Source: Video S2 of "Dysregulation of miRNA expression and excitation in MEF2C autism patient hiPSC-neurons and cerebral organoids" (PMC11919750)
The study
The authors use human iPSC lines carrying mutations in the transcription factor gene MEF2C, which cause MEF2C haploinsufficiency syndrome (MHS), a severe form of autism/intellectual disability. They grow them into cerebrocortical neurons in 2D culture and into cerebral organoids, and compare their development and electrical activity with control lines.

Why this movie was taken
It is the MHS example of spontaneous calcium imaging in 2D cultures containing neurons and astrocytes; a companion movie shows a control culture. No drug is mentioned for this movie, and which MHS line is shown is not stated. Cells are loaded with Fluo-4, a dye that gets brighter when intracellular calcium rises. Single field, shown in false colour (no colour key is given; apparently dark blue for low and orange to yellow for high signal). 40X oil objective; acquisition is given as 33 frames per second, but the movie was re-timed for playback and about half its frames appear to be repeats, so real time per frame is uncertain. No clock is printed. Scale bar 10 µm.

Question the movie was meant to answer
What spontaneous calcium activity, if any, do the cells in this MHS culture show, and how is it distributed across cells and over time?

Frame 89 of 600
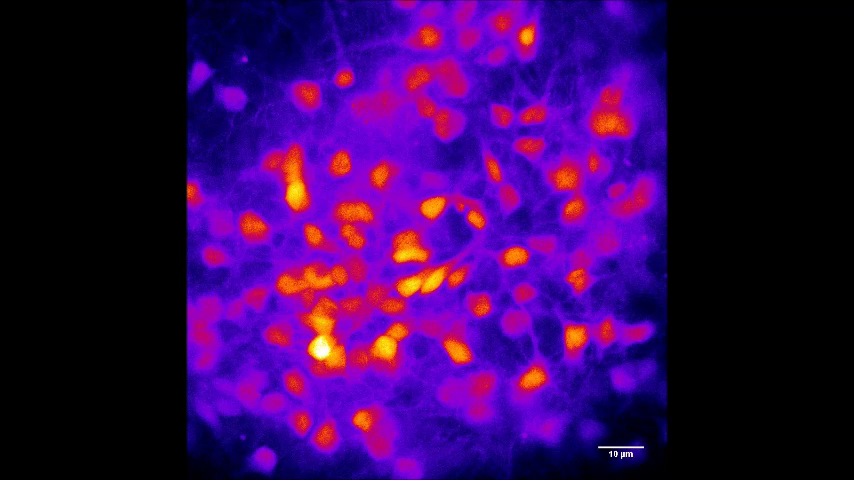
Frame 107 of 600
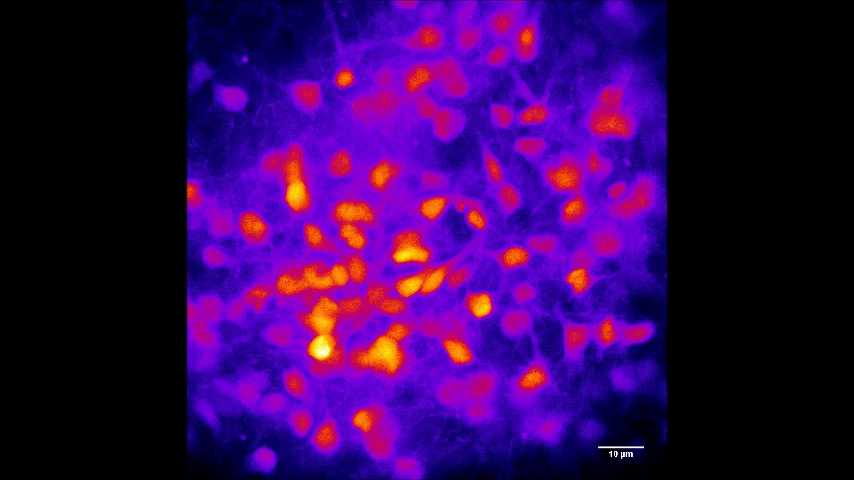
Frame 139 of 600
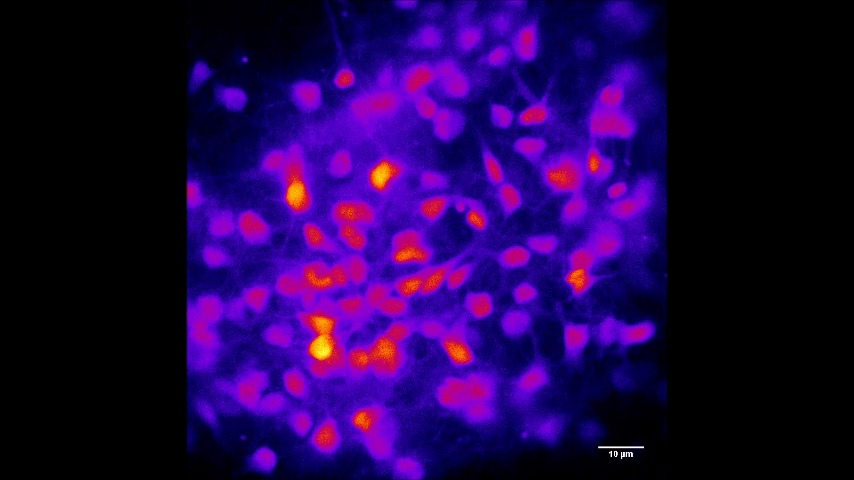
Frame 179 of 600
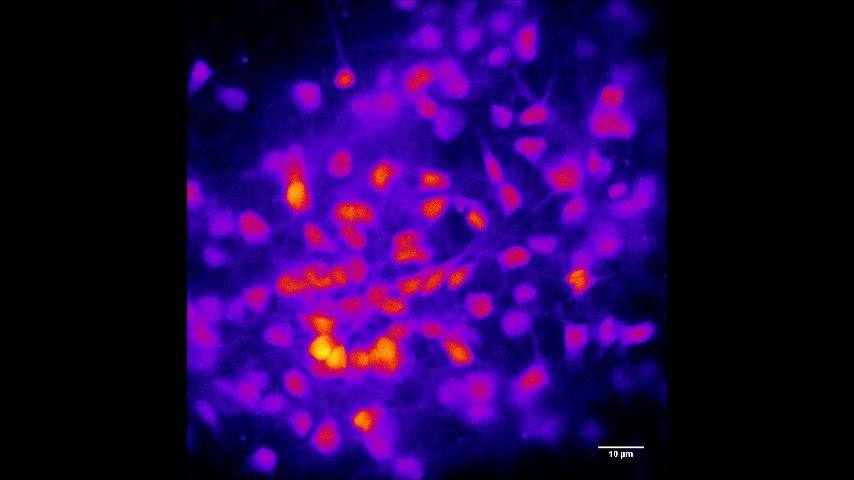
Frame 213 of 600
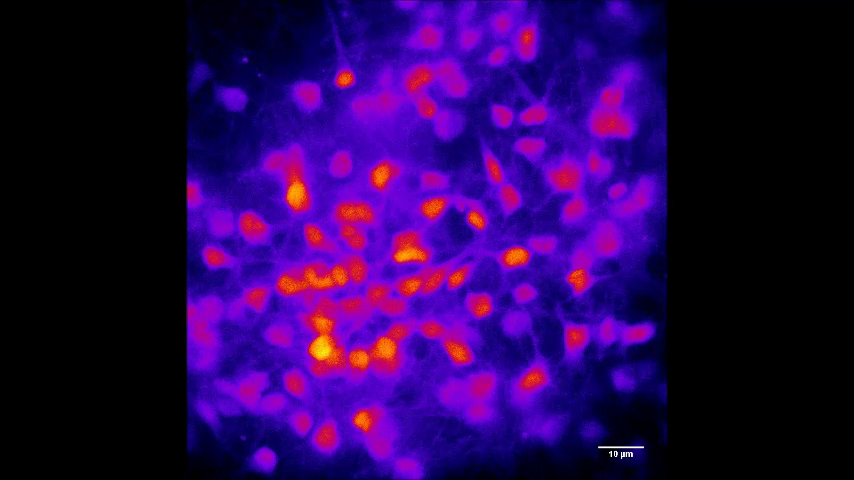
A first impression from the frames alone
One cell switches abruptly from discrete transients to a long calcium plateau and never fully resets. Seen: up to about frame 100 this cell rises and recovers with each burst. From about 106 it stays high until roughly 160, then declines over hundreds of frames with small burst-locked bumps on top. At the end it remains above its early troughs. Nearby cells do not make the switch. Inference: tonic firing or a depolarised plateau, store release with store-operated entry, or impaired extrusion. A sudden start with very slow recovery differs from the brief off-beat transients elsewhere. It may mark early calcium stress, or a second cell overlapping it.

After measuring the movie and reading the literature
Some neural cells get stuck at high calcium
One cell in a patient-type culture stops resetting after network bursts, stays at high calcium and slowly sinks back, but at least 4 of 122 cells in the one control movie do the same kind of thing, so it cannot be taken as a mark of the disease.

What cannot be tested comes first: cause, electrical state, cell type and the effect of light are not recorded in these movies, and there is one field per genotype.

In the MHS culture nearly every cell rises together about every 18-30 frames. I inverted the false colours to intensity and followed 103 outlined cells through 27 bursts.

The right-hand cell of the lower-right row does what the reader described. For five bursts it rises and falls back. From the burst at about frame 105 it reaches a similar height but does not come down: troughs go from 25-47 to 66-78, with noise near 1. It sinks over 110-190 frames, against mostly 11-21 frames before, and ends about 10 units above its early troughs. Its own burst response drops from 32-53 to 9-16.

It is not an optical accident as far as the file shows. Drift is at most a tenth of a pixel, field focus is steady, and the plateau fills the same outline as earlier bursts (correlation 0.97). A small end residue is slightly displaced, and there is no z-stack. Immediate neighbours do not step, but other cells shift upward for long periods, and scaled to burst size the target ranks only seventh of 103.

The decisive comparison is the control movie. Four of 122 cells there, chosen by eye, fire recovering transients, then rise and stay up with a slow partial decline. All four keep their outline (0.96-0.98) without drift, and 22-66% of the rise remains at the end. A rule for switches flags 9 of 122 control cells and none in reversed time; in MHS it flags 8 of 103 but 19 reversed, because bursts run down. So the behaviour is not exclusive to MHS, and I cannot say whether its rate differs.

A genuine lasting calcium elevation is the likeliest reading; depolarisation, slow entry and poor extrusion are inference. Light or dye stress is a serious rival: control transients lengthen in 36 of 43 cells and MHS bursts shrink almost fourfold, and fluo-4 alone can evoke slow events elsewhere. MHS burst decay does not slow, however.

The paper scores fast transient frequency and synchrony; Fig. 5A shows moving baselines but no marked switch, and Fig. S8's picture could not be opened. Lasting elevation out of oscillation is known under drug. This is a correct observation of a fairly ordinary kind, with no support for a disease reading.

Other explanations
1. Imaging or dye stress as the main cause of failed recovery: about 30%; compatible with the calcium rise being real. For: in control, transients widen within cells, later median longer than earlier in 36 of 43 cells (10.5 to 18.2 frames, p 4e-5), positive width-time trend in 38 of 45 cells; MHS bursts shrink nearly fourfold. Against: median half-decay in MHS stays 4-7 frames throughout; target switches early and partly recovers under continued imaging; no swelling or blebbing seen. Ageing of the preparation is not separable from light.
2. Second overlapping cell or focus change: about 5%. Against: footprint 0.97, no drift, flat field focus. For: the small end residue is displaced about 3-5 px, and local focus index falls. No z-stack.
3. Display scaling, bleaching, compression: about 2%. Neighbours and background do not step.
4. MHS-specific calcium stress or early death: about 3%. The same kind of switch occurs in control; partial recovery; no shape change seen. A difference in rate is untested.
5. Astrocyte or progenitor identity (a question separate from cause): about 25%. Mixed culture; fast burst-locked early transients favour a neuron; no stain.

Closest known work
Nearest opened: PMC8508770 (passages): cultured hippocampal neurons with bicuculline-driven synchronous oscillations; nifedipine raises basal calcium in some neurons at 25 uM and irreversibly in all at 100 uM, also in astrocytes. Same: cells leave oscillation for lasting high calcium, unevenly between cells. Differs: drug-evoked, rodent, Fura-2. Left as new: only that it occurs without added drug in a few cells of human iPSC cultures.
PMC11919750 (source, passages and Fig. 5): same cultures; frequency and synchrony, not the switch.
PMC11452489 (passages): plateau depolarisations underlie large calcium transients in cultured neurons; plateaus there are typically hundreds of ms, not many bursts long.
PMC12562483 (passages): an SK activator gradually raises basal calcium in epileptiform cortical culture; drug-evoked and gradual.
PMC2835761 (passages): fluo-4 AM itself evokes calcium spikes in 14% of cameleon-expressing SCN cells examined; a dye-effect lead, but transient spikes in slice.
PMC7573570 (passages): prolonged population bursts, not single-cell.
PMC9604026, PMC6769071 (search abstracts only): delayed calcium deregulation under toxic glutamate.

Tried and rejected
Drift, focus, saturation, repeated frames and neighbour bleed tested and rejected as the cause of the step (control). Automated counting failed its time-reversal check in MHS (8 vs 19) though not in control (9 vs 0), so no rates are compared. Amplitude-scaled ranking did not single out the target (seventh of 103). General slowing of recovery in MHS not found, but found in control (36 of 43 cells). Presence only in MHS rejected by the control cells. Seconds not given: Methods' 33 fps acquisition and '500 fps' movie preparation do not fix the frame time. S3: the drug label is strongest around frames 45-90 and the field falls after about frame 32, so slow re-elevations there are not counted. The light-stress and mechanism tests cannot be run on these files.

